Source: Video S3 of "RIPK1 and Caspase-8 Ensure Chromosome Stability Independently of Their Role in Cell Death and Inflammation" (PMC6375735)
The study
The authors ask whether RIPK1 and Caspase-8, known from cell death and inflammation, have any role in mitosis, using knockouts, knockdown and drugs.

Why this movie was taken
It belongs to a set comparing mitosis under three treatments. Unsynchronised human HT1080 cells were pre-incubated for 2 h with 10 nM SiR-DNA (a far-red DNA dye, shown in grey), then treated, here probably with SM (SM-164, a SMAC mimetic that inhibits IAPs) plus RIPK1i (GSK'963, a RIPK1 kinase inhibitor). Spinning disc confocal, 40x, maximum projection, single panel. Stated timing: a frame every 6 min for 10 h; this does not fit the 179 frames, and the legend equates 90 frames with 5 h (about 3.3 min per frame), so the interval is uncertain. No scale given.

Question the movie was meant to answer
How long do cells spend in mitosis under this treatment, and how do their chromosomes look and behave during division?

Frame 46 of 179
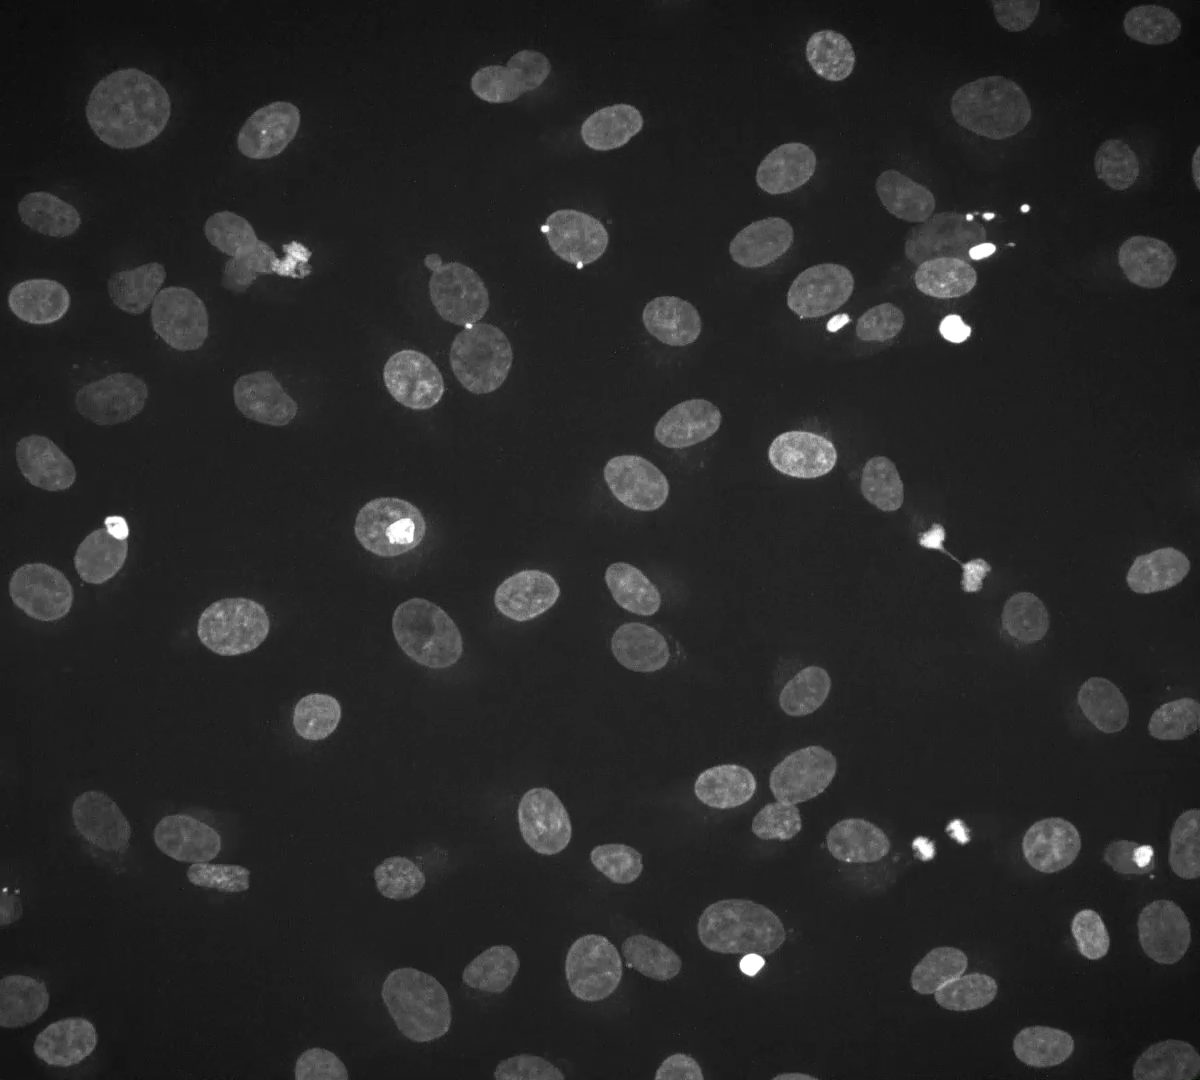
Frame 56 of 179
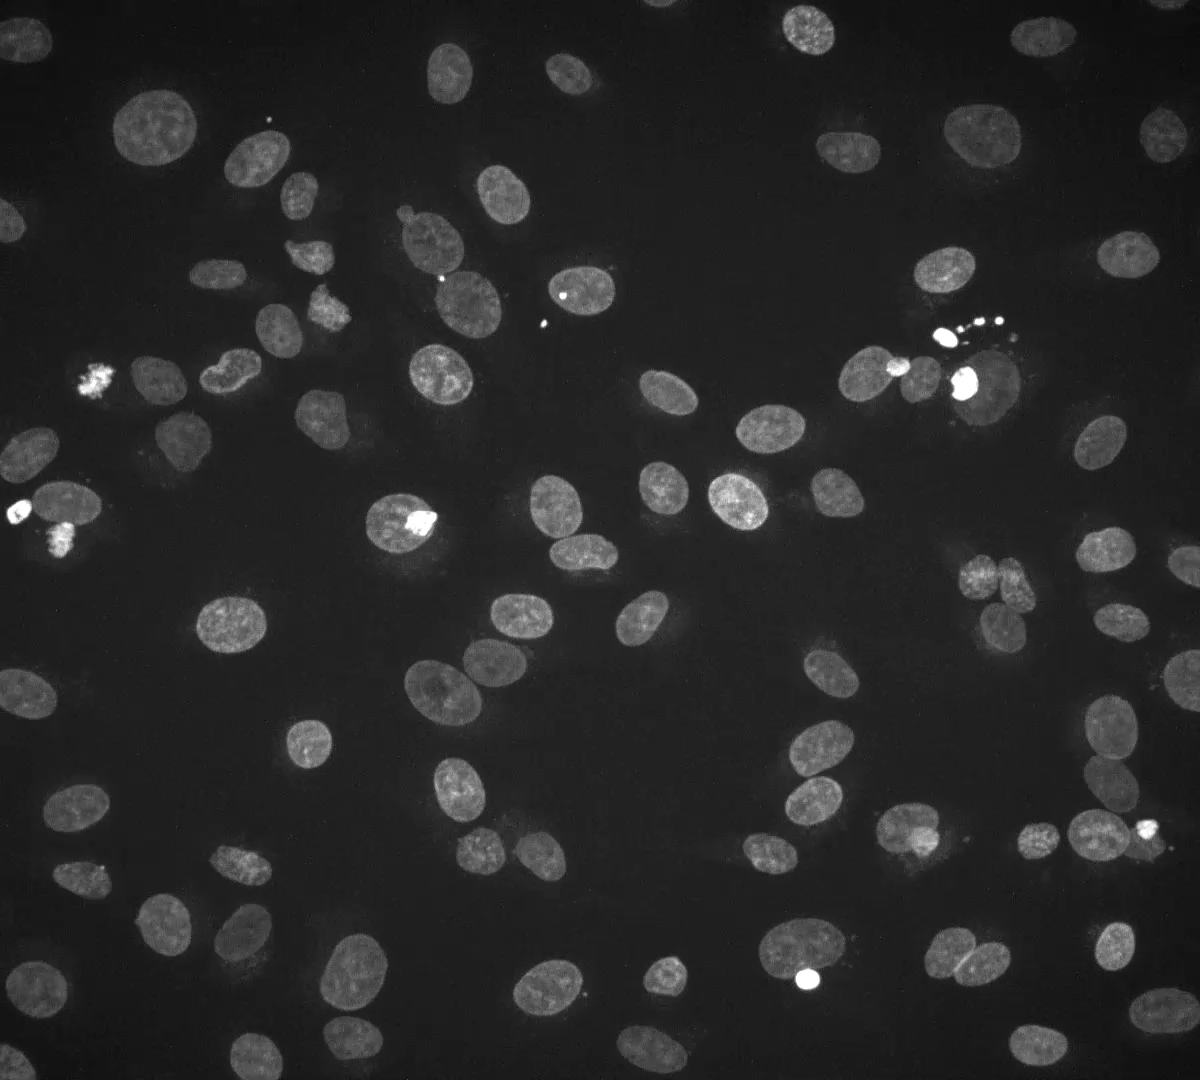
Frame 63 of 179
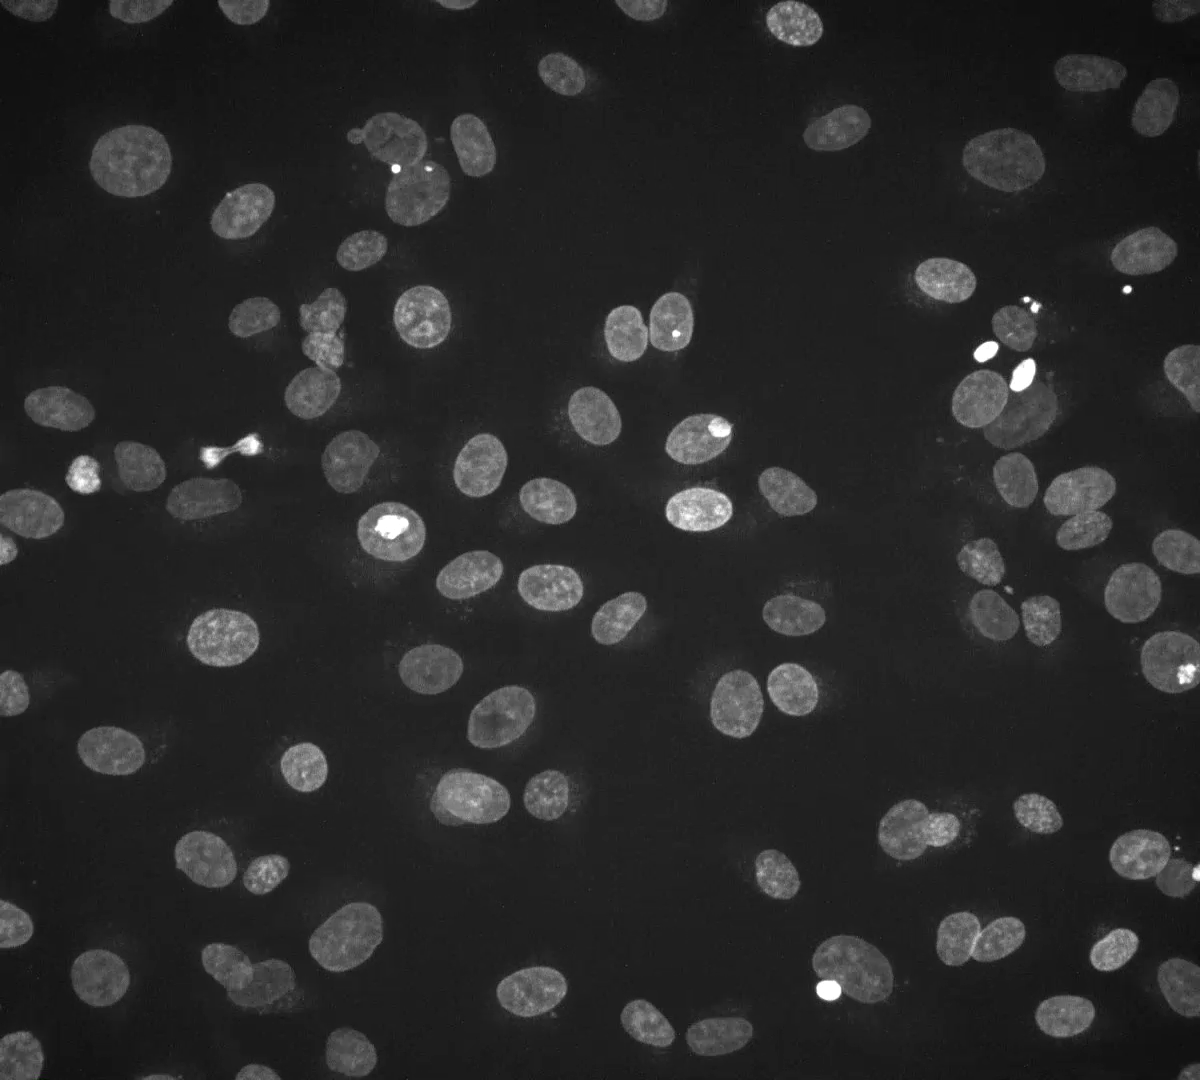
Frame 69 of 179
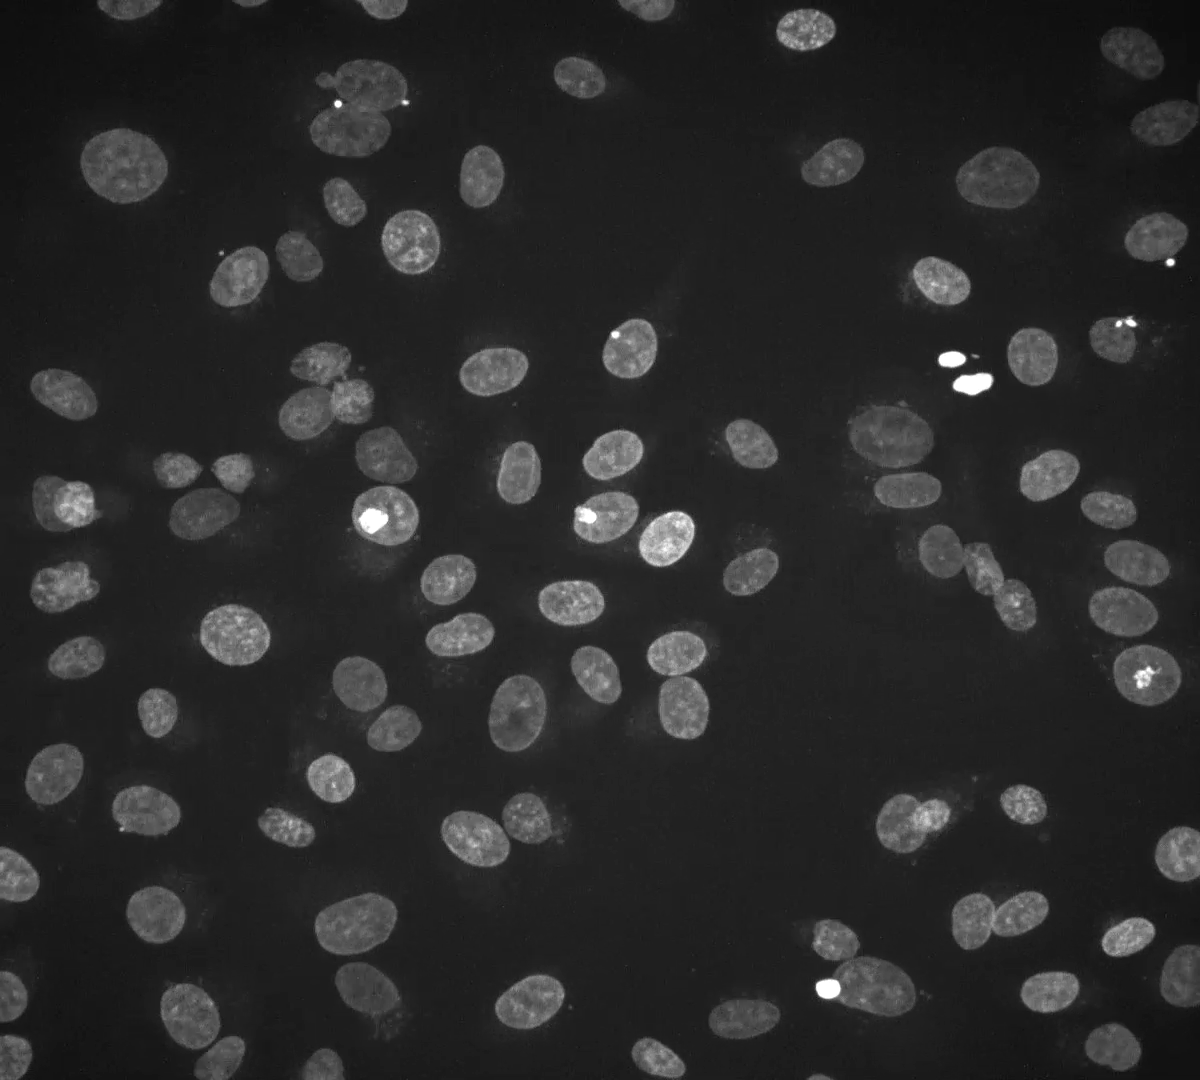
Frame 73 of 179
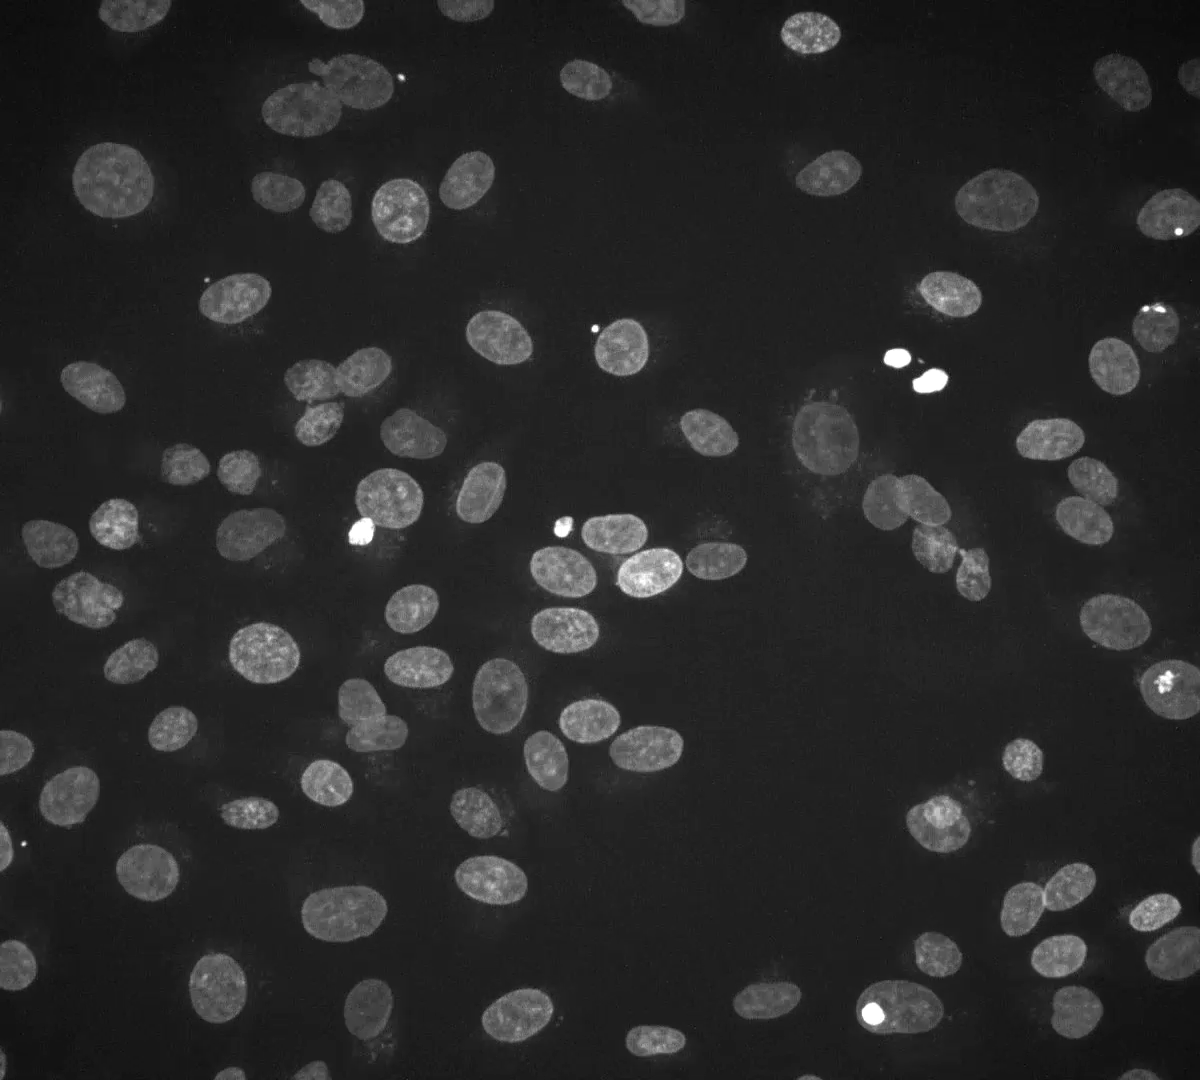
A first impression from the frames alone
Division failures cluster late in the film. The divisions reaching anaphase before about frame 50 gave two chromatin masses (one with a thin bridge), whereas later ones include at least four single-nucleus exits. The trend suggests a cumulative cause: dye loading, light dose, time in drug, or S/G2 damage carried into mitosis. Cells entering late were exposed during S phase, when catenanes and replication damage arise (established knowledge); applying that here is inference. Numbers are small.

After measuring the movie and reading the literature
Filmed cells divide worse as imaging goes on
In three of three films, one presumed to be the undrugged control, early divisions were nearly all clean (18 of 20) and the latest mostly ended as one nucleus (9 of 12), which resembles known damage from the DNA dye and imaging light, though no film lacks dye or light to prove it.

A dividing cell should line up its chromosomes, pull them apart and form two nuclei. In this film that works at first and then fails. I followed 13 mitoses with a readable exit. All 7 that reached anaphase by frame 51 made two masses, two of them bridged. Of the 6 later ones, 1 made two bridged masses and 5 ended as a single nucleus (severity against time rho=0.88). Mitosis also slowed, from mostly 4-6 frames to 9 and 11 for the last two. The observation is real, though small, scored by eye and unblinded.

The other films show it too. In mmc2, presumed DMSO by file order, 5 of 5 early divisions are clean, 3 of 3 in frames 46-90 are bridged, and 3 of 4 later cells exit as one nucleus. In mmc3, presumed SM, 8 of 9 early divisions are clean and 3 of 5 late ones end single. Pooled clean/bridged/single counts are 18/2/0, 2/6/2 and 0/3/9. Strict subsets keep the trend. So the drug is not needed, unless the files are out of order.

The cause is not tested. All films share dye, light and time on the stage. SiR-DNA at nanomolar doses is known to entangle chromosomes under 640 nm light, with no severe bridges when that laser is off (PMC10509460), and some cells here stretch and recoil or stay joined in the same way. With time removed, brighter mitotic chromatin went with worse outcome (r=0.40, p=0.02), but local illumination did not reach significance (p=0.12). I put about 75% on dye and light, 15% on culture decline and 10% on drug or other.

The first reader's general idea of a cumulative cause is supported; drug time is disfavoured; the S/G2 route is untested, and dye given only at G2/M still produced bridges elsewhere. Slower mitosis and exits without visible anaphase are not explained by the published bridges alone.

The source paper uses only the first 90 frames, without a reason, and plots totals, not time. Within that window the trend is present in the main film and mmc2 but not significant in mmc3, where 2 of 12 were defective. I therefore do not claim that the SM comparison is explained by the dye, and the paper's fixed-cell tests are untouched. The effect is already known; what may be new is only its graded course in long 10 nM HT1080 films.

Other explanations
1. Time in SM/RIPK1i drug: under 10% as main cause. For: drug time runs with film time. Against: the presumed DMSO film shows the trend (12 events, rho=0.94). It revives if the files are not in treatment order.

2. Damage taken in S/G2 and carried into mitosis (named by the first reader): about 40% as a contributor; untested, as cell-cycle stage is unmarked. For: late failures were in interphase during earlier exposure; SiR-Hoechst at 0.25-1 µM causes damage responses and reduced mitotic entry, clearest after 4 h (PMC5962532). Against needing it: dye given only at G2/M still produced bridges (PMC10509460).

3. Dye loading alone, without light: about 10%, part of the 75%. For: nuclear signal roughly doubles by frames 60-80; brighter chromatin, worse outcome. Against: signal then levels off or falls while outcomes worsen; the published bridges vanish without 640 nm light.

4. Culture decline over the run (medium, temperature, CO2): about 15%, untested. It could also explain slower mitosis.

5. Scoring or selection artefact as the whole trend: under 5%; consecutive-frame strips show the events in three films, and strict subsets keep the trend.

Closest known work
PMC10509460 (opened, most of it read) is the nearest. Same: spinning disk, SiR-DNA from 20 nM, severe anaphase bridges obstructing segregation and cytokinesis, dependence on dose, time and light. Differs: RPE-1, DLD-1, HeLa, U2OS, not HT1080; bridge tests filmed at 1 min for 90-120 min; time meant pre-incubation; outcome not plotted against time in the film; duration unchanged. What is left as new: a graded worsening within one long 10 nM HT1080 film, reaching single-nucleus exit, with slower mitosis.

PMC5962532 (passages read). Same: damage and poorer cell-cycle progress over hours of imaging in dye. Differs: 0.25-1 µM; reduced entry and G2 arrest rather than failed separation; lower laser power did not rescue; duration of mitosis little changed.

PMC10620154 (passages read). Same: high light prolongs mitosis. Differs: 488 nm with fluorescent proteins; passages read did not mention SiR-DNA.

PMC4600740 (not opened): reports minimal toxicity.

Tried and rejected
Went against the reading: local illumination did not predict outcome once time was removed (p=0.12), so the one clean division in a dim corner of mmc3 at frame 87 is an anecdote. mmc3 within the first 90 frames has no significant trend and fewest defects (2 of 12, against 3 of 8 in mmc2 and 5 of 10 in the main film). That also does not match SM having most defects in Fig 5B, though my criteria differ and numbers are small; it leaves room for a wrong treatment order. After frame 90, 3 of 12 exits still made two masses.

Not scored: unclear exits in mmc3 (2b, 2k, 2r, 2s, first large cell of 2h, several late edge cells and three long mitoses without exit); edge cells 1g and 1t and a long mitosis (1m, about frames 94-131) in mmc2.

Non-convex nuclei rise in the three films, but merged neighbours affect this. Drug as main cause rejected on the presumed DMSO film. My earlier statement that all arms are affected by frames 46-90 is withdrawn: 4/4 and 3/3, but only 1/3 in mmc3. A check gave no output.

